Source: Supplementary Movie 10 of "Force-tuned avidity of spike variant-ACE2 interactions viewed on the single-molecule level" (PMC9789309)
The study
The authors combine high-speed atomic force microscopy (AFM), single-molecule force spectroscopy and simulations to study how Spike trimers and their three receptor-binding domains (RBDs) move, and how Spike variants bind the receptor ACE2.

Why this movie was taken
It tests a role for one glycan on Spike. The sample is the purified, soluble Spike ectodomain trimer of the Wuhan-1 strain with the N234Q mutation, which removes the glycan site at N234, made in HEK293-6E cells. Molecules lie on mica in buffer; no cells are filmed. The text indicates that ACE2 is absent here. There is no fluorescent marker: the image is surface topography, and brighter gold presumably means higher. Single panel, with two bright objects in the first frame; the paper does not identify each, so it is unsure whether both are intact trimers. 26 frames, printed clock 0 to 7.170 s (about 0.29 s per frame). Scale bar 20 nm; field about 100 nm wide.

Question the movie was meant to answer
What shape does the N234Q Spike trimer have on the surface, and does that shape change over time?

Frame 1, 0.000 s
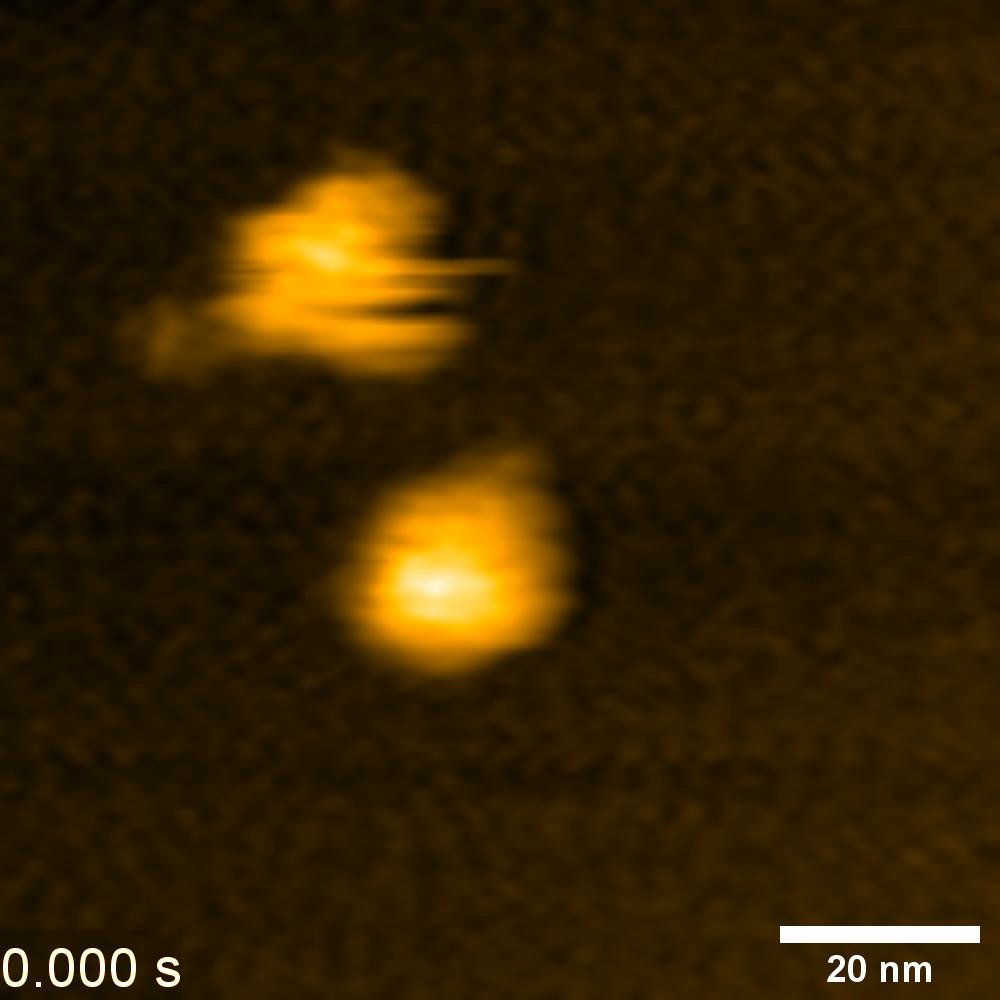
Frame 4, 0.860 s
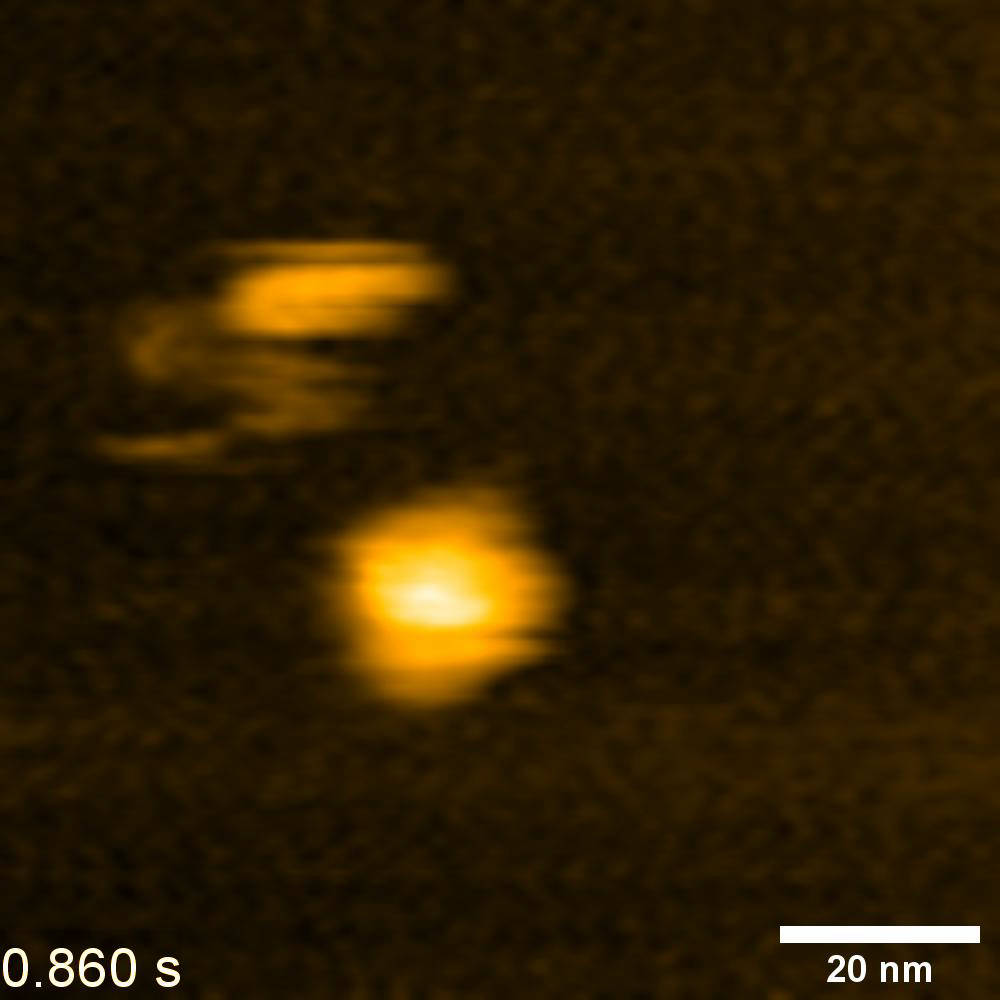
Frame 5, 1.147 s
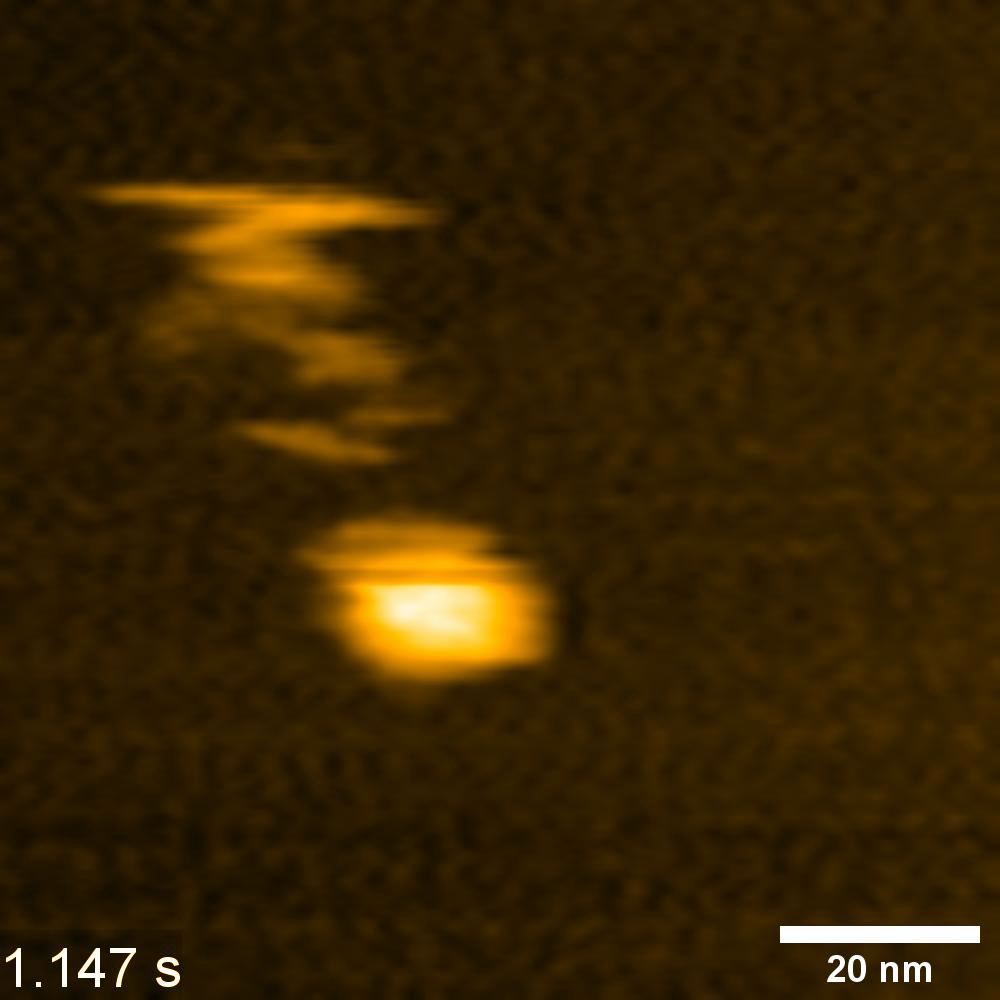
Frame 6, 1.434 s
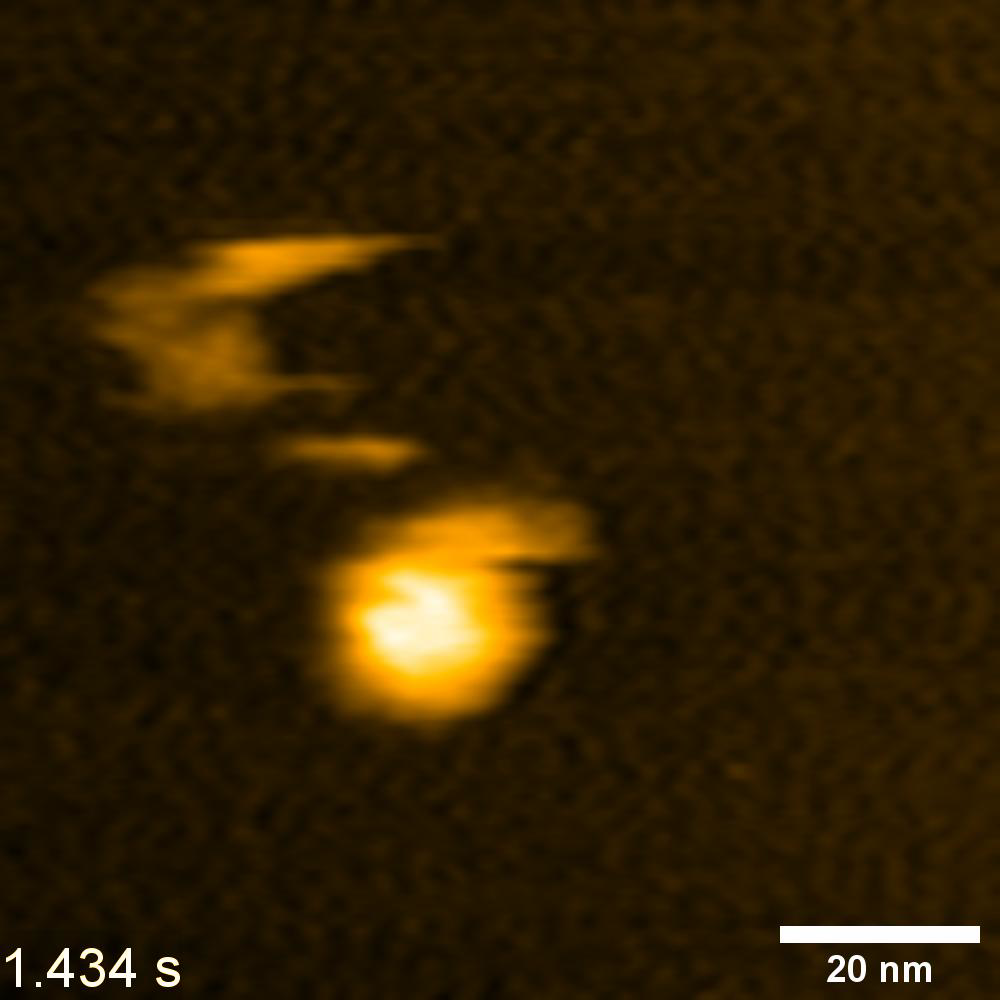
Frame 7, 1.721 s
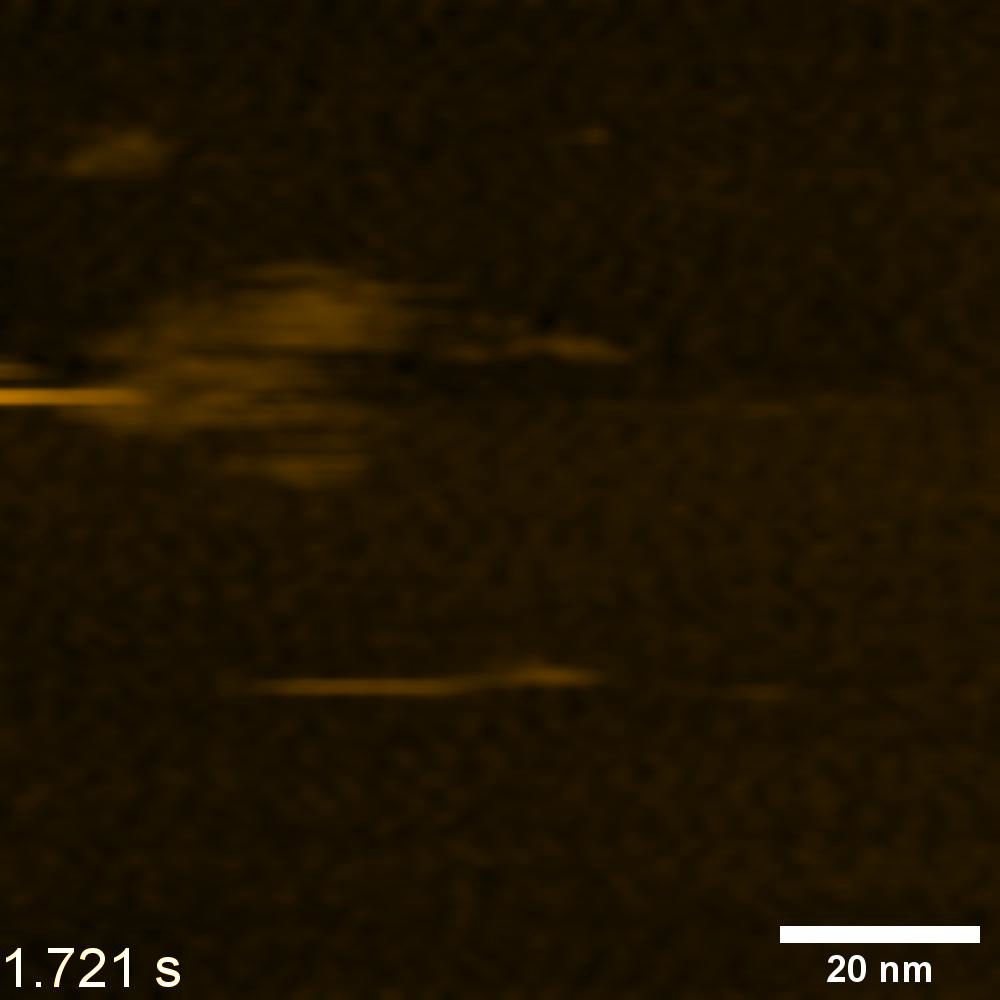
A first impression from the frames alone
The neighbour collapses stepwise and apparently irreversibly from a tall body into a low set of linked lobes. Seen: in frames 1-3 the neighbour is only somewhat lower than the compact trimer. A rod-like arm stands out on its mobile side in frame 2, that side goes low in frame 3, and the far part breaks up in frames 4-6. From frame 9 to the end it stays far lower than the trimer in the same image and spreads over about 30-35 nm, and no tall body re-forms. Because the height comparison is within single images, it is not only a display effect. Inference: this could be one Spike losing its quaternary packing (protomers splaying, or S1 loosening from S2) caught within about 1-2 s, rather than RBD motion. The missing N234 glycan might affect stability, but this movie has no control. A molecule tipping over or denaturing on mica would look similar.

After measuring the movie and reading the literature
One neighbouring particle flattens within about two seconds
Beside one compact Spike mutant molecule that stays tall, one irregular and unidentified particle loses its tall part in about 2.3 seconds and stays low for the remaining 5 seconds; damage by the scanning tip or surface is the likeliest cause but was not tested.

What cannot be tested comes first: there are no raw heights, no tip-force series, no matched control, and the paper does not identify the neighbour. Cause, mechanism and any role of the missing glycan therefore remain open.

What is seen is one event. The compact trimer stays 11.5-12.4 nm high in 24 of 24 usable frames. The single neighbour falls from 8.6-9.8 nm (frames 1-3) through 6.3-7.4 nm (4-6) to 3.3-5.1 nm in 18 of 18 frames from 9 to 26, while its footprint grows from about 500 to 670-720 nm2. A ratio made without a colour model falls likewise, and background noise shows that the height scale did not change. The flattening is real and is not reversed during the remaining 5 s. The neighbour already had a low foot in frame 1, discrete steps are not resolved, and frames 7-8 are disturbed and unusable.

Some measurements limit the reading. Apparent volume averages 70-77% of its start after frame 9 but returns to the start value in frame 18, so lasting loss of material is not shown. Spikes in Movies 1 and 3 have a similar footprint with a core never below 6.0 nm in 238 sampled frames, which the neighbour lacks. Yet those scales are assumed, Movie 2 dips to 5.4 nm on a guessed scale, and Supplementary Fig. 15 shows variant Spikes on 5.5-6 nm bars. An ordinary open, sprawled Spike is disfavoured, not excluded.

The likeliest account, about even odds, is a loosened molecule pulled apart by tip and mica. Published HS-AFM at a similar amplitude and setpoint breaks strong non-covalent bonds. Against it, the trimer beside it survived, most of the fall precedes the disturbed frames, and the paper reports no noticeable dragging. Spontaneous splaying into the known loose trimer or an aggregate also fit.

None of 5 other movies shows a lasting fall, but each follows one main object, so no rate follows. In Movie 11 one or more sampled frames reach 8.3 nm against a mean of 13.3 and were not inspected.

Fig. 4a shows the particle cropped at the edge, bright then dim, without comment; the text passages read describe only the closed trimer. The nearest other work says N234Q was exclusively closed; this neighbour, if it is a Spike, is one exception, possibly a damaged one. What is new is one filmed flattening of one unidentified particle, useful mainly as a caveat on heterogeneity and tip damage.

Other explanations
1. Change into an ordinary open, sprawled Spike, about 12%. For: footprint 670-720 nm2 matches Movies 1 and 3 (701, 773 nm2), and Supp. Fig. 15 shows Omicron and Delta Spikes (with ACE2) on 5.5 and 6 nm height bars, so low Spikes exist. Against: Movies 1 and 3 keep a 7.1-7.4 nm core, never below 6.0 in 238 sampled frames; the neighbour is about 4 nm. Weak points: those heights assume the bars of Fig. 1; Movie 2 (lowest 5.4, scale guessed) comes close to frame 10 here (5.1).
2. Spontaneous splaying into the known loose trimer, about 13%. For: compact and loose trimers interconvert in bulk. Against: bulk changes there follow storage or pH change; no tip-free control.
3. A piece desorbs or is carried off, about 8%. For: lower mean volume, separate blob in frame 13, trimer looks larger afterwards. Against: volume 2179 in frame 18.
4. Tipping over, about 5%. Sideways Spikes in Movie 1 keep a core of about 7 nm.
5. Aggregate, contaminant or different material after frames 7-8, about 11%. The particle is unidentified.
6. Display scaling, about 1%: stable noise and colour-free ratio.

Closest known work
Nearest opened: PMC9789309 (source): same movie, same particle in cropped panels; event not described in the passages read.
PMC13528683 (opened, passages): later HS-AFM work that cites the source, says N234Q was exclusively detected closed, and discusses compact and extended trimers. No collapse in the passages read.
PMC10543594 (opened, passages): reversible compact to loosely associated Spike trimers in bulk; same kind of loosening, not filmed.
PMC7496922 (opened, passages): HS-AFM tip breaks strong non-covalent bonds at similar settings; same suspected cause, other molecules.
PMC7577971 (abstract only): antibody-induced Spike disruption, cryo-EM. PMC7883093 (abstract only): HS-AFM of S1 on oxides. Costello et al. 2022 known only as cited in checks.
Left as new: one filmed flattening of one unidentified particle, with its height course.

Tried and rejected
Display rescaling as cause: rejected. Frames 7-8 as evidence: rejected, scale and baseline change there. Conserved volume: inconclusive, mean lower but frame 18 back at the start value. Ordinary open Spike: disfavoured, not excluded, because Supp. Fig. 15 shows Spikes on 5.5-6 nm bars and the other movies' height scales are assumed. Repeat in Movie 11: no lasting fall. Literature: no filmed Spike trimer collapse found in 7 searches. Not possible: tip-force series, raw heights, second N234Q movie without ACE2.

